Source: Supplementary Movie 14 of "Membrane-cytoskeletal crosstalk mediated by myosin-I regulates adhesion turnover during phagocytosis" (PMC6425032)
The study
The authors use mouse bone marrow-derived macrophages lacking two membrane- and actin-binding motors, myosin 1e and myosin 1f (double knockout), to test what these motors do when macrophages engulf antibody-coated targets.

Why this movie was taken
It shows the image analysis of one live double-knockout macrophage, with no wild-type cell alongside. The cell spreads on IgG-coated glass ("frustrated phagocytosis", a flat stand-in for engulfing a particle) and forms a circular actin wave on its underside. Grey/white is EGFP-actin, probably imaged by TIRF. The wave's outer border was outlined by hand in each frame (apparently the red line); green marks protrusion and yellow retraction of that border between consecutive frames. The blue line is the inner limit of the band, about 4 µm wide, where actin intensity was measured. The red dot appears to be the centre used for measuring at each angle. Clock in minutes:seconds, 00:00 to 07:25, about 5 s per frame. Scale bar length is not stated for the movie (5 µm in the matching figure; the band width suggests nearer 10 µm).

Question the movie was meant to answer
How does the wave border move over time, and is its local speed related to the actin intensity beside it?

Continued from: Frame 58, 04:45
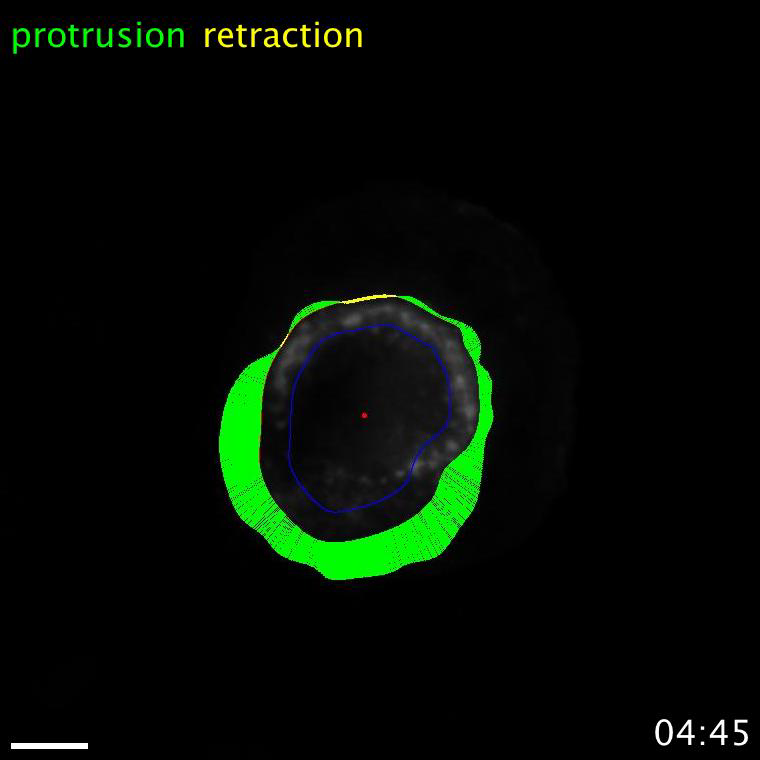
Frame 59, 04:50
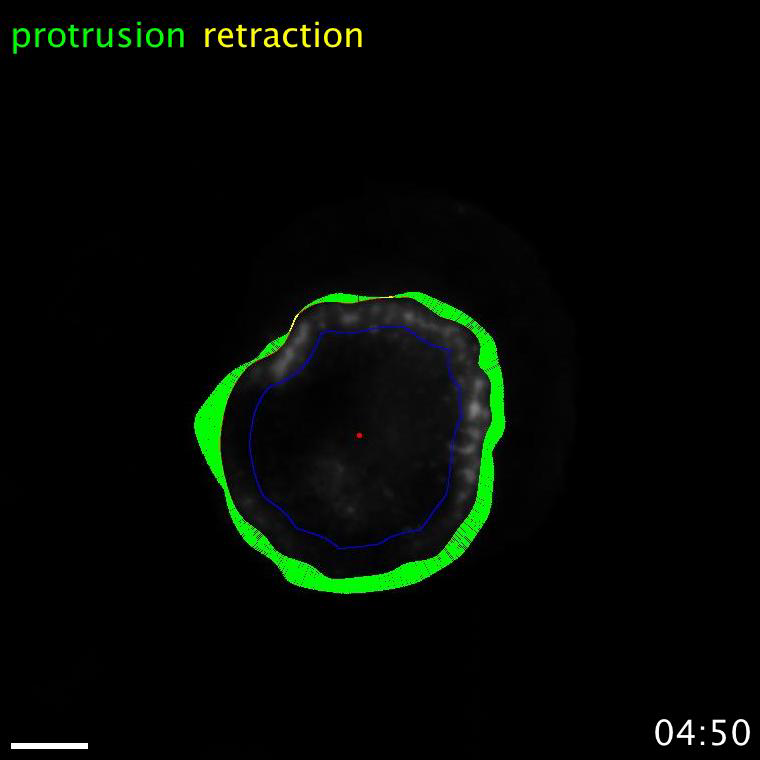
The wave's outburst is giving way to slower expansion around almost the whole ring. The border has filled the area marked at 04:45, and the coming step is outward nearly everywhere, mostly about 1–3 µm, with the largest, about 3.5 µm, at one actin-poor sector that bulges. Even the dense arc that had stayed nearly still now edges outward in places, so activity has probably spread sideways from the original burst. The side that erupted first has now come within about 2 µm of the edge of the cell's footprint, which may be why it slows.

EGFP-actin follows unevenly. The old puncta behind the first burst have faded into interior haze, consistent with disassembly, and the territory gained there remains almost empty. On the flank with the former notch, however, puncta now lie up to about 3 µm beyond the previous border, while the fragmented patch has largely gone. A shift of several micrometres in 5 s makes new assembly likelier than transport. The new front therefore can build dense actin within seconds, which modifies my picture of it simply leaving actin behind. It also makes a tracing switch less likely on that flank, though not in the dark sector.

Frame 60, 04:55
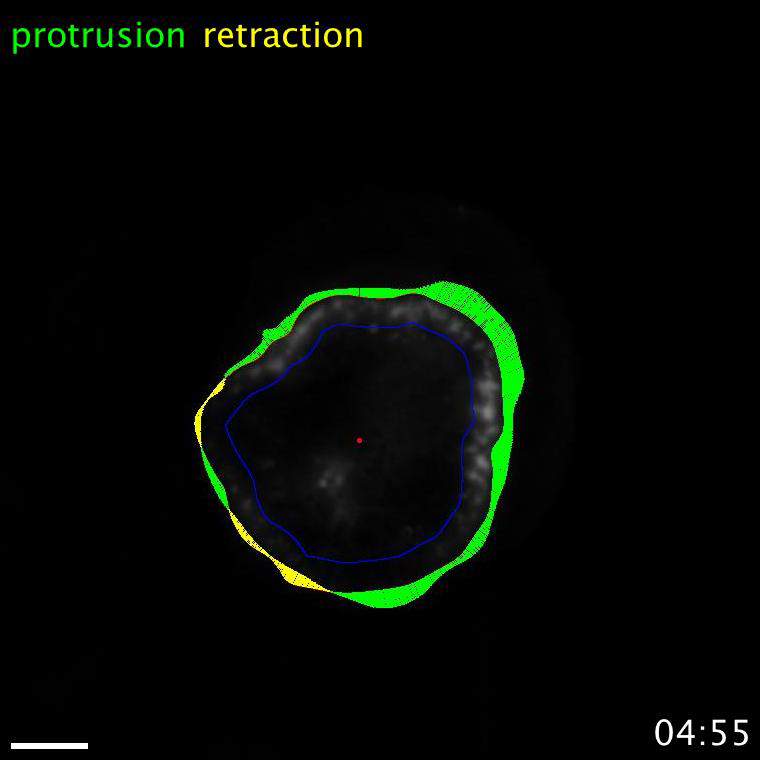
The wave's expansion is passing to the opposite side of the ring: the sector that erupted first stops just as the actin-rich arc picks up. The border has filled the area marked at 04:50. The coming step slips back about 1 µm at the new bulge and along part of the original burst, but pushes out up to about 3 µm beside moderate, punctate EGFP-actin on the far shoulder. The bulge and the first-burst side have now reached the edge of the cell's footprint, whereas about 10 µm of cell still lies beyond the far shoulder. The early sector has therefore probably run out of cell to cover; it may also be refractory, but this movie cannot show that.

On the actin-rich flank, puncta lie about 1–2 µm farther out, matching the border's advance. Assembly there is keeping pace, unlike the bulge, which is still nearly empty as it stalls. Sparse actin thus does not guarantee fast advance, least of all where no cell remains ahead.

The interior haze behind the first burst has brightened into a small cluster of puncta, so my reading of simple disassembly was incomplete. This may be local reassembly, although actin moving closer to the glass could look similar.

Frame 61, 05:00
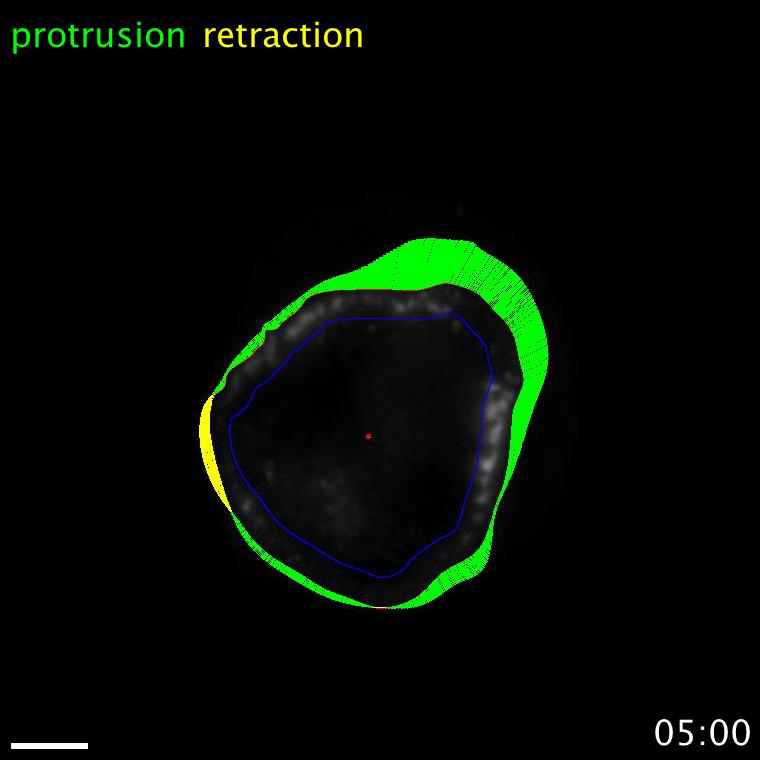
The wave is firing a second outburst on the far shoulder, nearly opposite the first, so the slow expansion around the ring was an interlude. The border has filled the area marked at 04:55, and the coming step throws the shoulder and neighbouring arc outward by up to about 6 µm, over 1 µm/s, into the side of the cell that still has about 9–13 µm of free footprint.

The shoulder's EGFP-actin puncta have nearly vanished, leaving a gap in the ring just before the jump. As with the patch lost before the 04:45 spread, local disassembly may free the border, although the wave may simply have outrun its filaments. Actin loss is not required everywhere, because the adjoining arc still holds puncta near its border, at or above the ring's average brightness, and jumps just as far. The densest flank has shifted outward about 1–2 µm with its border and will advance less.

The sector that erupted first partly retreats by about 1–2 µm from the cell's edge, while its other end still gains about 2 µm. The interior cluster has dispersed into haze, so any reassembly there was brief.

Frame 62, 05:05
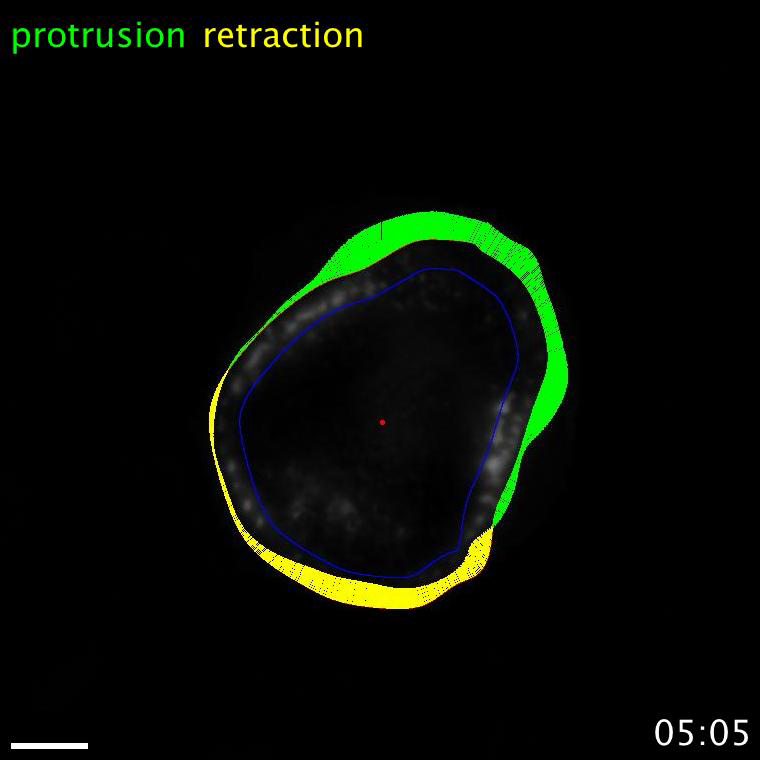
The wave is becoming polarised: its second outburst continues on the far shoulder while the side that erupted first gives way, so the ring starts to shift rather than just expand. The border has filled the area marked at 05:00, and the coming step adds about 3–4 µm around the shoulder, where several micrometres of cell remain ahead. Opposite, the actin-poor edge retreats by up to about 3 µm. It had advanced to the very edge of the cell's footprint, so the wave may simply be falling back from a limit it cannot pass. Refractory assembly or competition for limited actin regulators could add to this; the movie cannot separate them.

EGFP-actin again lags behind the jump. Puncta on the arc beside the shoulder have dimmed, and some now lie beyond the inner measuring limit, while the new front holds only a few faint ones. The densest flank has dimmed and split at its upper end, with some puncta farther out, just before the adjacent border jumps about 3 µm. This again links local remodelling to release, without showing cause.

The interior haze has regained distinct puncta, so my reading of its actin as briefly reassembled was premature.

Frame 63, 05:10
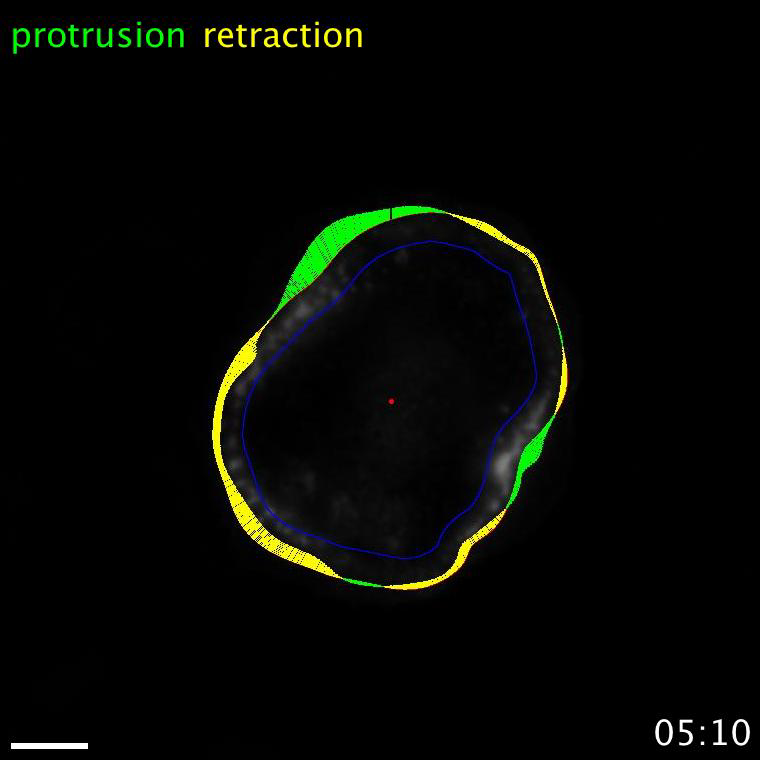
The wave's second outburst has peaked and is being handed sideways. The border has filled the area marked at 05:05, but the far shoulder is now marked to slip back about 1 µm, while the arc beside it takes over with a step of up to about 4 µm. The shoulder has come within about 2 µm of the edge of the cell's footprint, whereas the arc still has about 4–6 µm of cell ahead. Expansion thus passes to a region that still has somewhere to go, though a refractory shoulder would look the same. The arc's EGFP-actin has broken into dimmer puncta just before this jump, another case of remodelling preceding release, though not proof of cause.

On the densest flank, actin at the upper end now forms a continuous streak several micrometres farther out, following the displaced border. The bright patch below it hardly moves, so new assembly is likelier than wholesale sliding.

The edge that erupted first has nearly stopped retreating, but the adjoining side will withdraw about 2 µm, so the ring keeps shifting. Interior puncta have faded to haze again, suggesting flickering assembly or changing closeness to the glass.

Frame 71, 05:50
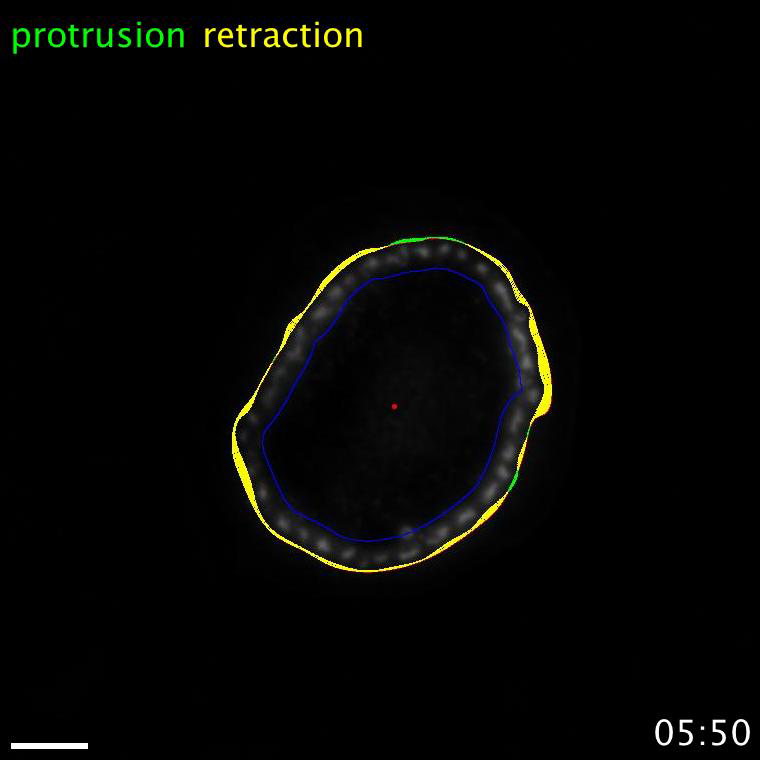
The wave's outbursts have ended, and it has contracted into a smaller, nearly uniform ring enclosing about 20% less area than at 05:10. At its widest, around 05:10–05:15, it filled nearly four-fifths of the cell's footprint and lay within a few micrometres of the edge almost all round, so the last burst had little cell left to spread into. From 05:15 most of the arc and shoulder that had jumped slip back. The opposite side withdraws, advances by about 1–2 µm around 05:25–05:30, then retreats again, so my idea of a ring becoming polarised and shifting did not hold.

As it retreats, EGFP-actin fills most of the gaps with separate puncta, including the sectors that erupted, while the dense flank's streaks break into puncta. The band brightens by about half while its perimeter shortens by only a tenth, so compaction alone is too little: filaments must also assemble there, or actin the wave had outrun must join it. The interior haze clearing as the neighbouring border closes in fits the second route.

This repeats the earlier cycle of fast, actin-poor expansion followed by slow, actin-rich tightening. The puncta could be podosome-like contacts gripping the IgG surface. Here, more even actin accompanies smaller steps, without showing which causes which.

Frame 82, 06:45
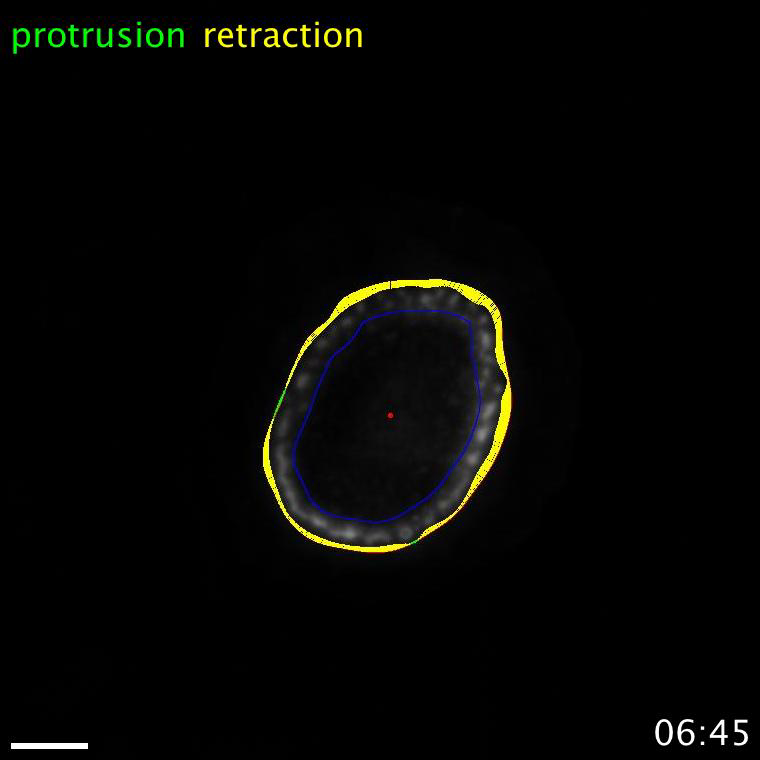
The wave is still tightening, now around nearly the whole ring, and encloses roughly a third less area than at 05:50. The end opposite the lower arc and the denser flank have come in by about 4–5 µm (under 0.1 µm/s), the other flank by about 3–4 µm and the lower arc by only about 2–3 µm. Small advances along that lower arc around 06:00 and 06:20 were soon reversed, so no new outburst took hold. From 06:25 retreat dominates again, and the coming step is inward almost everywhere, by up to about 2 µm.

EGFP-actin follows the border inward. Puncta on the denser flank merged temporarily into a nearly continuous band, and those on the lower arc brightened. The band's mean brightness rises by about a third as the perimeter shortens by nearly a fifth, so compaction accounts for most of the gain, with some assembly possible. One small, ring-like spot on the lower arc stays fixed throughout while the border closes toward it. It may be an adhesive contact holding that side, although its hollow look is unlike a podosome's actin core, and a vesicle or stationary optical speck is possible. The faint footprint persists outside, so the wave is again withdrawing beneath a spread cell.

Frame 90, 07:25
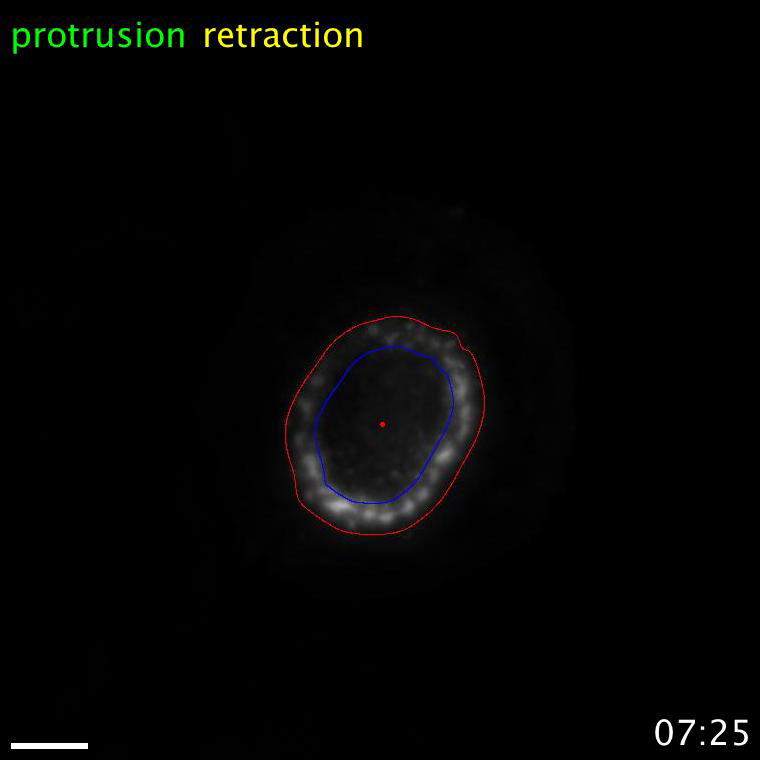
The wave keeps tightening to the end of the movie, losing roughly another 35% of its enclosed area, but the retreat is uneven. The end opposite the lower arc comes in by about 4–6 µm, with a step of nearly 3 µm at 07:10, while the lower arc gives only about 2 µm. EGFP-actin brightens on that slower arc and stays sparse along much of the faster end. Denser filaments may hold the border there, or simply accumulate because it moves slowly.

The border folds into a corner around the fixed ring-like spot, then gives way by about 2 µm after 07:20, and the spot is no longer evident. Its disappearance argues against a stationary optical speck. A contact that resisted retreat and then let go would fit, but the hollow spot could also be a vesicle that the border happened to pass.

The last step adds about 1 µm on a dim flank and a shoulder, too little to call a new outburst. Across the movie, sparse actin marks the fastest outward movement most clearly; retreats of 1–2 µm per step come from actin-rich border as readily as any. Without a wild-type cell, myosin loss cannot be credited.

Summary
On IgG-coated glass, this double-knockout macrophage cannot close a phagocytic cup. Fc-receptor signalling, known from other work to drive Arp2/3-dependent actin assembly, here accompanies a closed actin wave on its underside. The cell stays spread over about 2000 µm² throughout, while the wave beneath it alternates between fast, one-sided expansion and slow tightening. From 00:00 to about 00:25 its broad end expanded, at up to about 1.3 µm/s, until its tip and shoulder reached the cell's edge; its narrow end collapsed just after 00:30. It stalled by 01:00 and shrank from 01:20 to about 03:05–03:25. A slow regrowth followed, then failed from 03:55. At 04:35 one side erupted; activity spread around the ring, and the opposite shoulder fired at 05:00. By 05:10–05:15 the wave filled nearly four-fifths of the footprint. It then mostly tightened until 07:25, becoming smaller, oval and more continuously lined with EGFP-actin puncta. Turnover and myosin-II contraction could both explain the tightening.

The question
Yes for outward bursts, weakly otherwise. Brief local advances, some reaching about 6–7 µm per 5 s step, are separated by pauses and slow retreat. Beside advances above 3 µm, EGFP-actin averages about 40% of its level beside steps below 1.5 µm in either direction. During the bursts, where more than 6 µm of cell lay ahead, the median step fell from about 5 µm beside the sparsest actin to about 1 µm beside the densest. Retreats of 1–2 µm lie beside dense and sparse actin alike; only those above 2 µm, such as the 00:30 collapse, favour sparse actin. Step size regardless of direction is almost unrelated to actin. Exceptions matter: dense actin advanced slowly at 03:15–03:45, a punctate arc jumped at 05:00, and an actin-poor bulge stopped at 04:55 on reaching the cell's edge. The ring also thins as it lengthens and brightens as it shortens, so low actin may follow expansion rather than permit it. All advances above 3 µm come from 13 intervals in two bursts. Hand tracing is least certain where actin is dim, and one cell without wild type cannot show myosin dependence.

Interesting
1. Bursts stop, sector by sector, where the wave comes within about 2 µm of the cell's edge, and expansion passes to sectors with cell still ahead (00:25, 04:55–05:15). The cell boundary may end each burst, with or without refractory assembly. The movie's second burst starts about four and a half minutes after the first; macrophage actin rings elsewhere cycle in about 166 s and expand at 2.4 µm/min (PMC12111861), far slower than these jumps. Confidence is moderate for the edge limit, low for refractoriness. Imaging PIP3 or active Cdc42/Rac with actin, in both genotypes and on cells spread to different sizes, would test it.

2. The border outruns its filaments: at 04:45 old puncta stay behind, and by 04:50 puncta appear up to about 3 µm ahead on one flank. After 05:10 the band brightens by half while the perimeter shortens by only a tenth. New assembly is likelier than sliding or compaction alone; confidence is moderate. Faster TIRF with a membrane marker, photobleaching and acute Arp2/3 inhibition would separate assembly, transport and tracing error.

3. Dense patches sometimes break up just before nearby jumps (04:45, 05:00, 05:05), and a fixed, hollow spot at a border corner vanishes as the border gives way after 07:20. Adhesions may locally restrain the wave, though the spot could be a vesicle; confidence is low. Vinculin or paxillin imaging, with local laser ablation of contacts, would test this.

